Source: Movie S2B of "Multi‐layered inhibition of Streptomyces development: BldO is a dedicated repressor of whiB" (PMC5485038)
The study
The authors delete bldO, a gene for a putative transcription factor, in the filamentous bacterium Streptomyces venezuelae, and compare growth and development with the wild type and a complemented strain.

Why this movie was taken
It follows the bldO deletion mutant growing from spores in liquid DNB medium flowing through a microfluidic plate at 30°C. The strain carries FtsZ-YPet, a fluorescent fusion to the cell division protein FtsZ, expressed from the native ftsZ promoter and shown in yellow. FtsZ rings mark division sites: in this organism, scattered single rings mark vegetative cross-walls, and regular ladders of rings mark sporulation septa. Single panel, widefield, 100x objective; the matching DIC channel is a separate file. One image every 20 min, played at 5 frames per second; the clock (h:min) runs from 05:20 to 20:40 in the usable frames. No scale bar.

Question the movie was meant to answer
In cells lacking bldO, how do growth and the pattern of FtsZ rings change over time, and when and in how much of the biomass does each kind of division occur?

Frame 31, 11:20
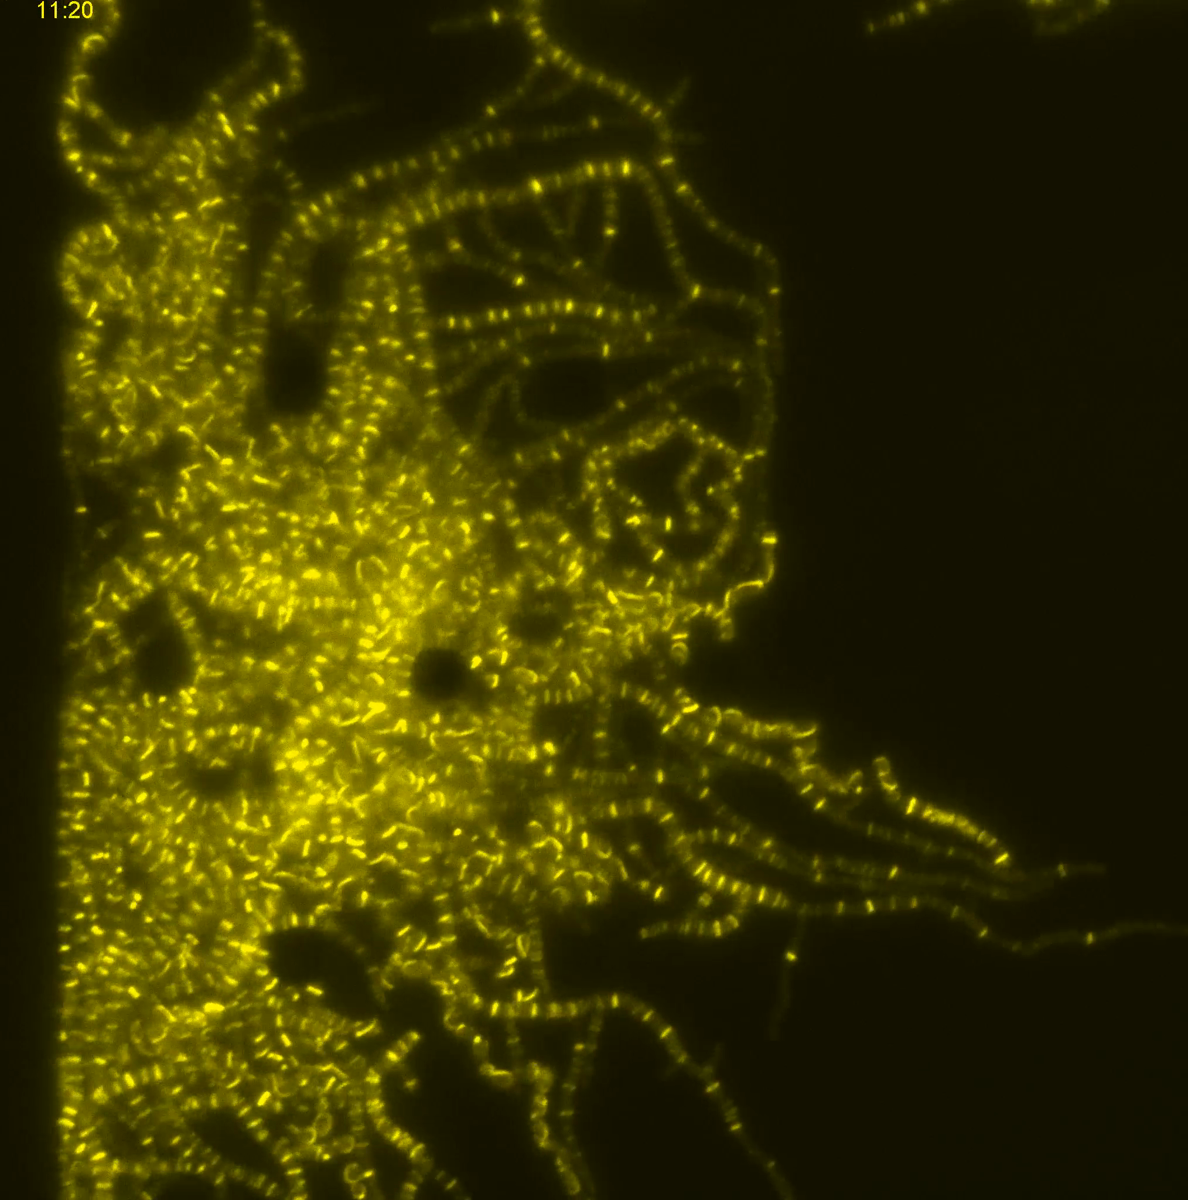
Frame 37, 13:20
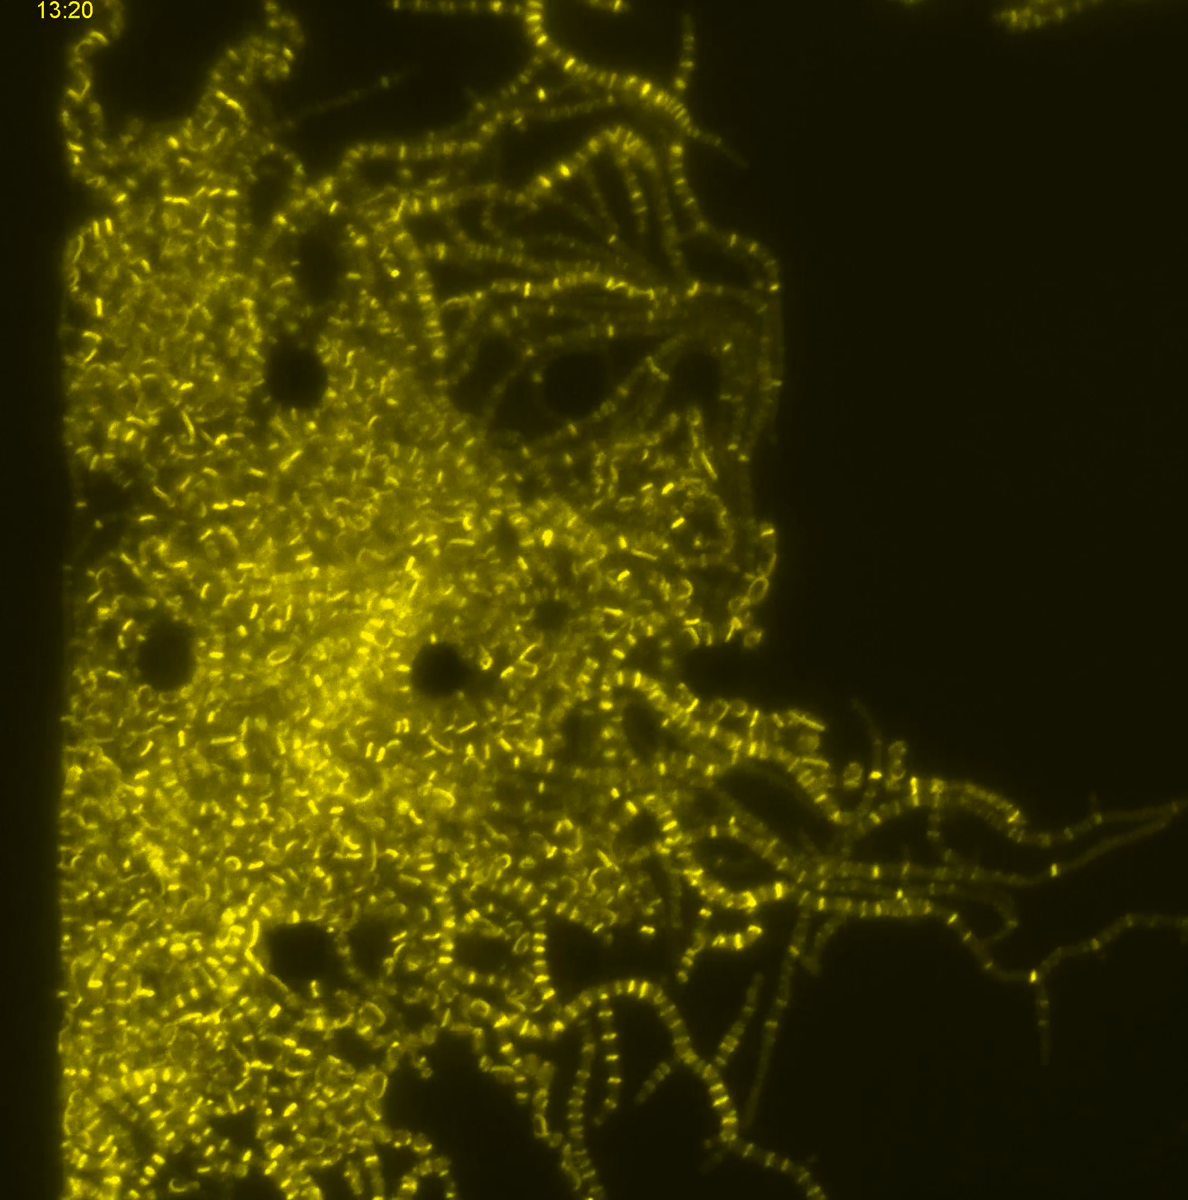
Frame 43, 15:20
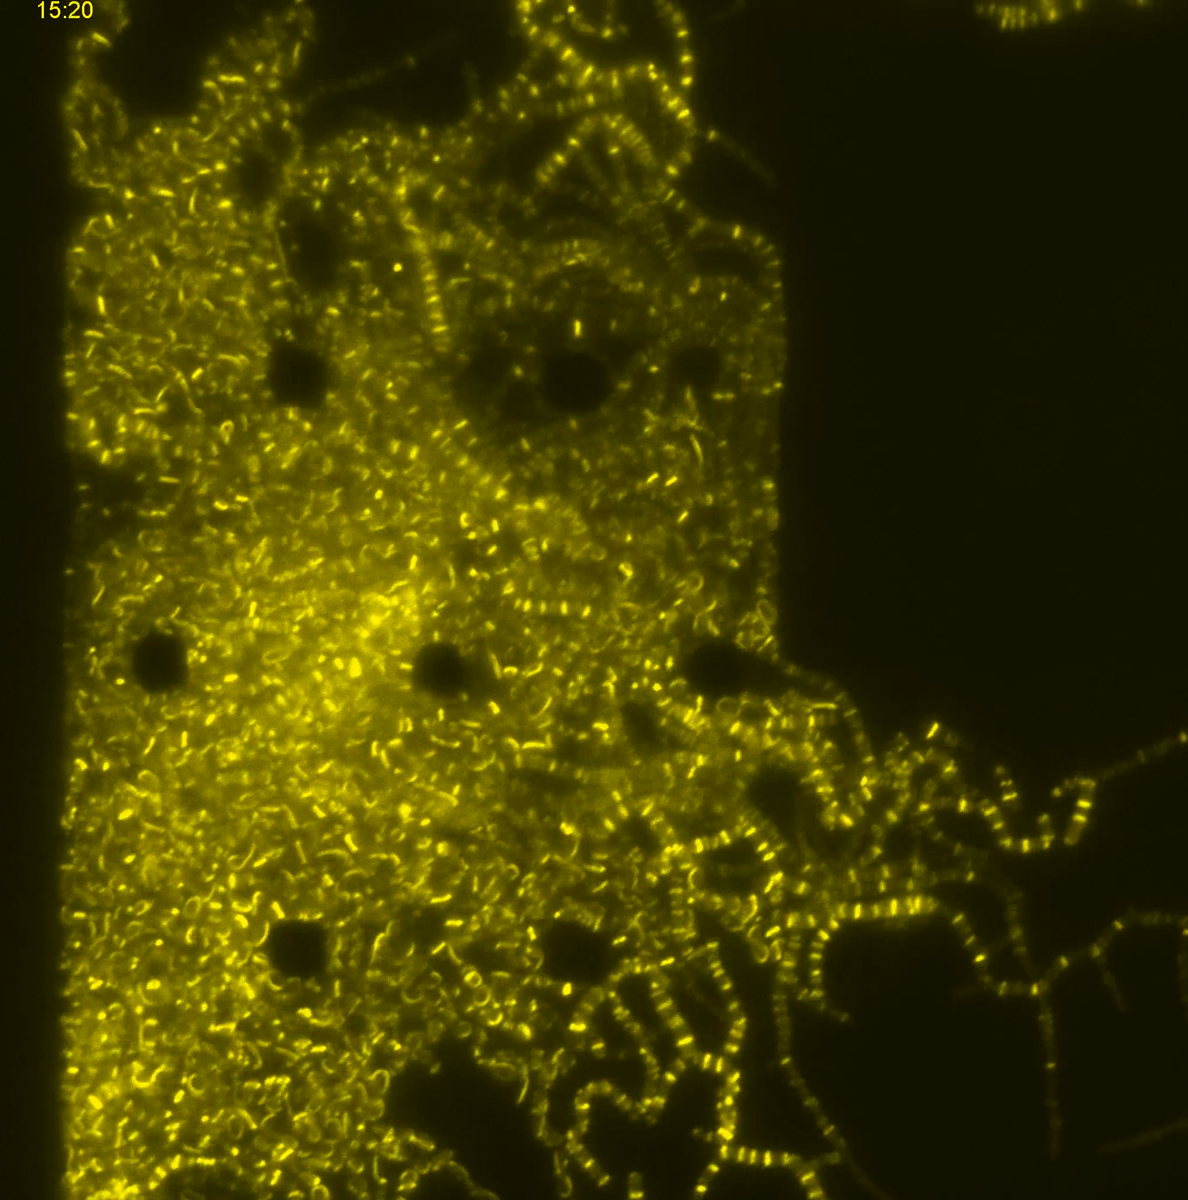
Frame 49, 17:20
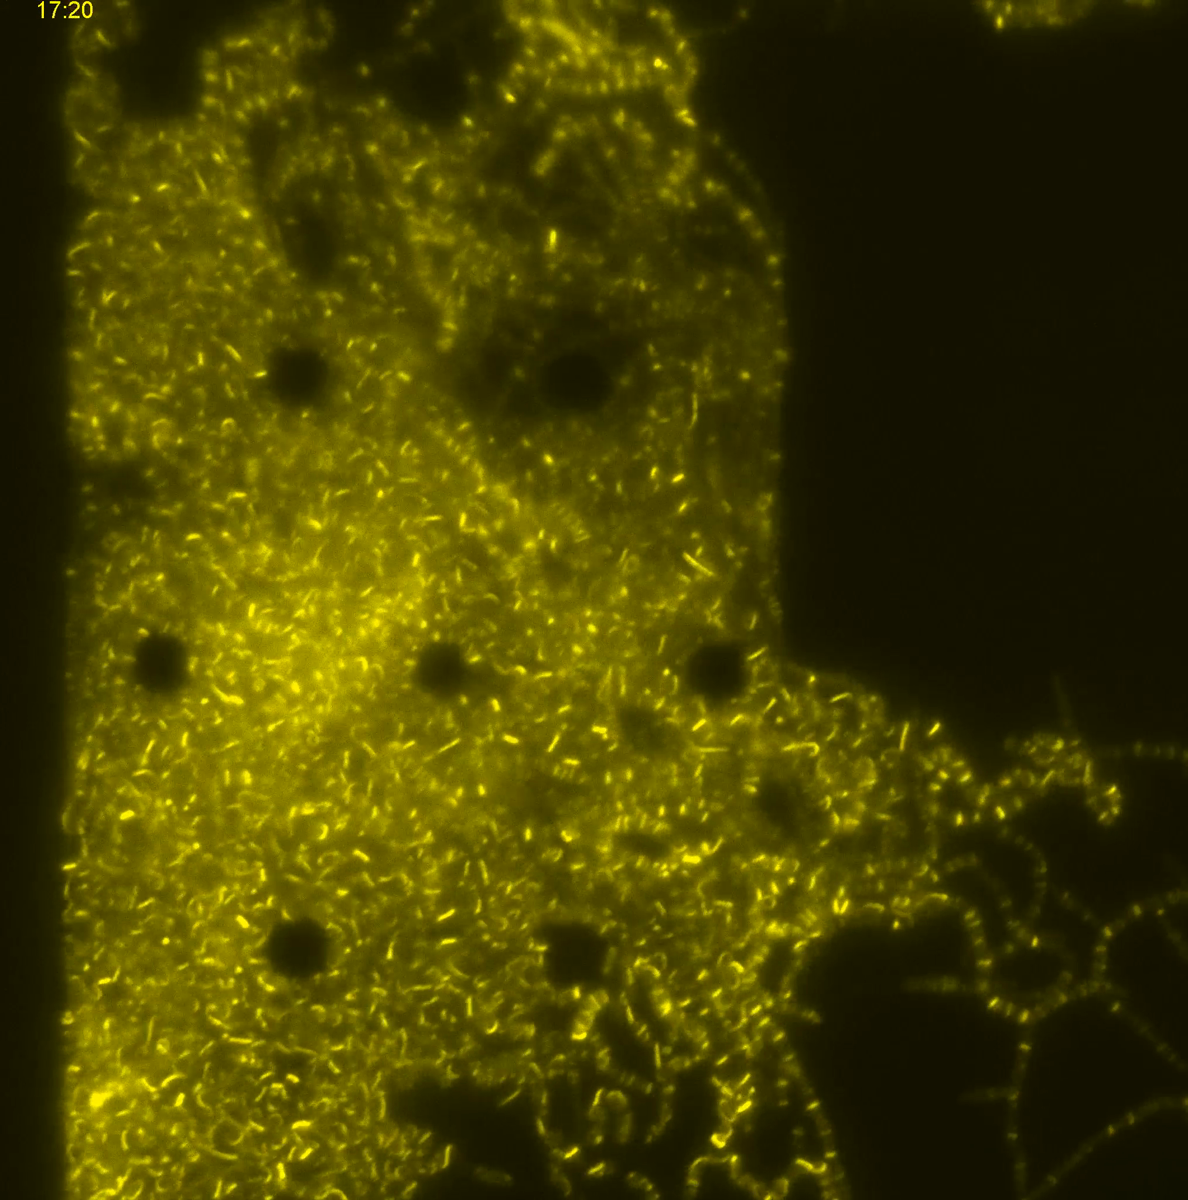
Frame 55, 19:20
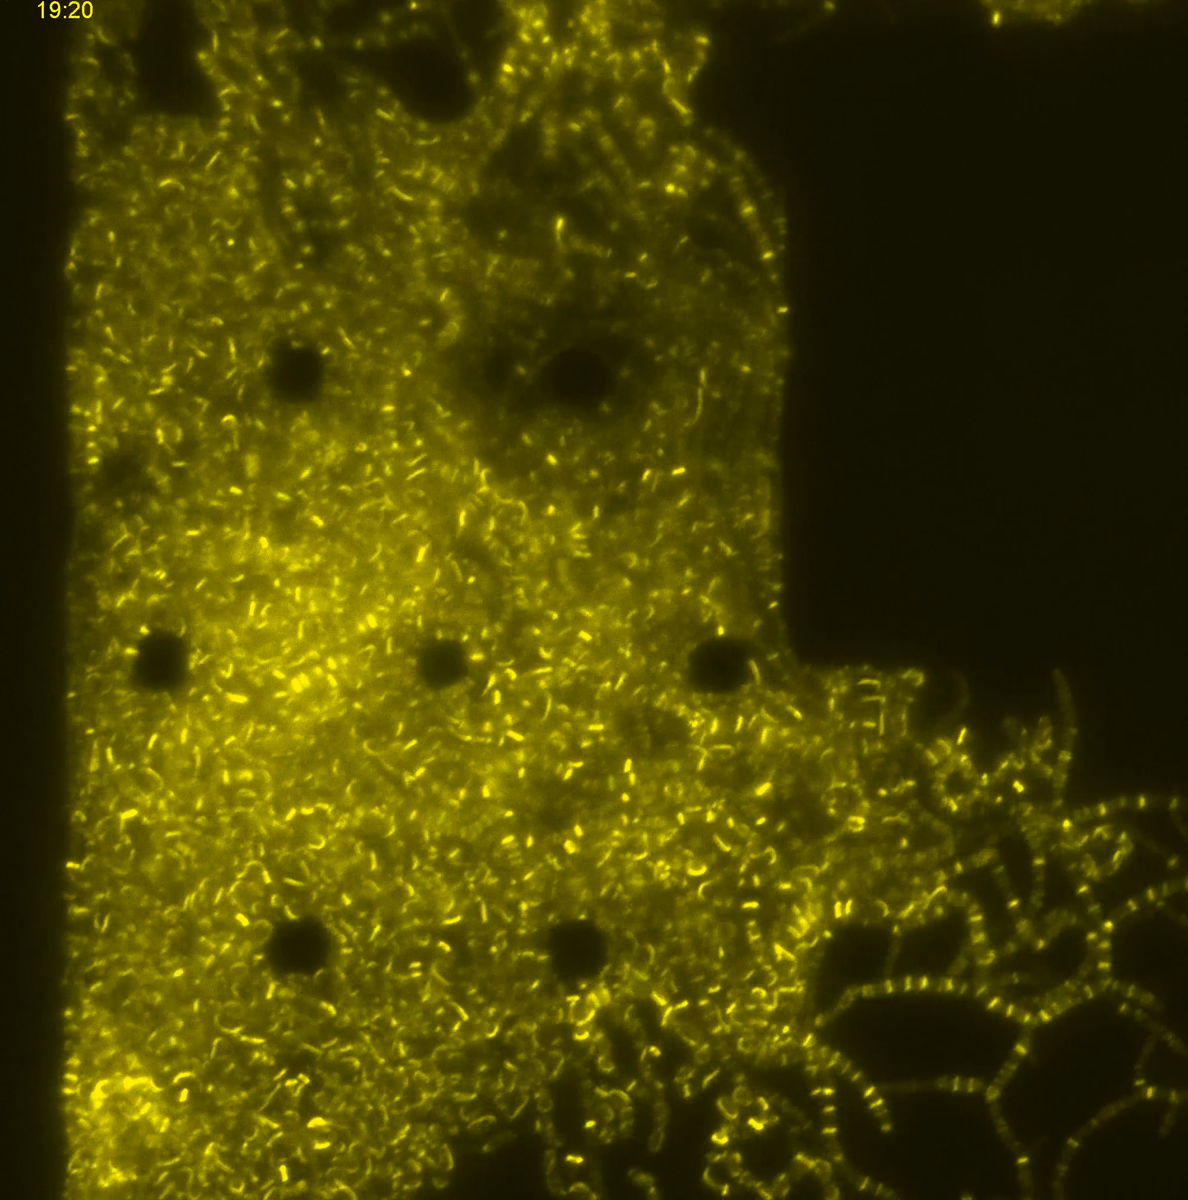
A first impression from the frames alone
FtsZ assemblies seem to get longer with time instead of constricting. Seen: at 09:00-09:40 the ladder rings are short bars of uniform width set by the hypha. From about 10:40 longer bars and open arcs appear among them, and by 17:00-20:40 many look clearly longer than the original rings. A constricting ring should shorten to a dot. Inference: FtsZ may stay on a membrane that is swelling, so the ring widens with the compartment, or it may reassemble across or along a rounded cell that has lost its division geometry. The notes treat persistence as stalling or replenishment; growth in length is a stronger and different claim. A change in ring tilt when cells rotate could raise the number of full-width bars, but should not exceed the original ring diameter unless the cells widened.

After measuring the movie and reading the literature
Division-protein arcs appear after spore chains break up
In one movie of the bldO mutant, division-protein rings shrink or blur away as hyphae break into spore-like cells and are followed by somewhat longer bars and curved arcs; a few lie lengthwise along cells, most could not be assigned, and ordinary rings do not steadily lengthen.

The missing tests come first. No single FtsZ ring could be followed through the change at 20 min steps, cell width was not measured, and there is one mutant movie. What follows is order and statistics, not mechanism.

In the bldO mutant nearly all hyphae form ladders of FtsZ rings by about 9 h. Later, bars and open arcs appear in the disordered mass. The first reader proposed that rings lengthen instead of constricting. The shapes are real from about frame 29. Of three marginal groups followed against registered DIC, two go from ladder to dots and then to arcs among separated cells. The third shows only haze, faint outlines of round cells and one lasting bar. Where an order can be seen, shortening or dispersal comes before the long shapes.

The typical bar does not lengthen: the median is 13.5-15 px throughout. Very long bars, over 22 px, and arc counts are no commoner than overlaid early frames produce, and the 95th percentile of bar length does not rise. One moderate class does rise: bars of 18-22 px go from 22 of 839 at frames 24-27 to 179 of 2072 in eight frames from 30 to 59. Nine crowding overlays give 80 of 2296, at most 4.9%; the lowest real late frame is 5.8%. Blur reached 6.4% in one control, and the class was chosen after the data were seen. There is no steady later growth.

Where these bars lie is mostly unknown. In a random 24, 3 run along a cell or its edge, 3 cross hyphae like ordinary rings, and the rest are possible (2) or unassignable (16). In a hand-ranked 24, two are clear lengthwise bars, best seen in an isolated cell at frame 31. Tilted rings can account for many arcs, and wider cells for some bars.

Wild type does not show the rise, and the complemented mutant shows no clear one in small samples. The whiB strain shows outlines and more bars over 18 px, but without a crowding control and with a flat chord tail in the printed frames.

The passages read in the paper do not mention these shapes; Fig. 3B shows the late fields without resolving them, and Figs. 2 and S1 show no FtsZ. The nearest paper opened describes lengthwise septa in ssgB mutants. What may be new is FtsZ bars and arcs after ladder breakdown in this one mutant movie. Faster imaging of isolated chains with a wall dye would settle it.

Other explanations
1. Ordinary transverse rings, including rings in slightly wider hyphae or cells, seen among the 18-24 px bars (3 of 24 random), plus tilt of rings after rotation (about 30%). A half-lit tilted ring can trace up to 1.57 times its diameter, so many arcs need no growth. Tilt cannot give a straight 24 px bar in an isolated cell, but cell widths were not measured, so wider rings are not excluded.
2. Crowding and side-by-side merges (about 15% as the main cause): explains >22 px bars and could explain arc counts and is seen at frame 33. Against: overlays reach only 4.9% in the 18-22 px class, while real late frames are 5.8-13.8%.
3. One ring widening with a swelling cell (about 5%): dots come first in 2 of 3 groups and the median is flat, but single rings could not be followed.
4. Renewed division or growth in spores (about 5%): a mid-cell bar lasts frames 29-34. Not excluded.
5. Focus and display: blur alone reaches 6.4% in one control, so focus may add in some frames; frame 28 is less sharp.

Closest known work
PMC8061694 (opened, passages) is nearest: single SsgB substitutions in Streptomyces coelicolor give additional tilted or lengthwise septa in spores. Same: division machinery off the normal plane in spore compartments. Differs: ssgB mutants and septa, not FtsZ-YPet over time in a bldO mutant; none in over 1011 wild-type spores. Left as possibly new: FtsZ bars and arcs after ladder breakdown, a few lengthwise, in one bldO movie.
PMC2625393 (opened, passages): several FtsZ foci per septum before rings complete; before, not after, septation.
PMC9823044 (opened, passages): FtsZ phosphosite variants fail to form visible ladders. Its reference list names papers on dynamin-like proteins stabilising FtsZ rings in sporulation and on ftsZ substitutions causing spiralling septation; these were not opened and are close leads.
Search openings only: PMC7968930 (SepH), PMC8953583 (longitudinally dividing symbiont).

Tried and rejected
Whole-field object lengths were dominated by merged neighbours; crowding controls then removed the path-length, chord and arc-count tails as evidence. Only the 18-22 px class survives; that class was chosen after seeing a check, so it is post hoc. First overlays were misregistered by about 12 px and redone. One script failed. Pixel size is not stated and the whiB movie is at a different scale, so lengths are in px within each movie. Withdrawn from the first version: that lengthwise bars rarely complete division, and that whiB must fall for FtsZ to clear.

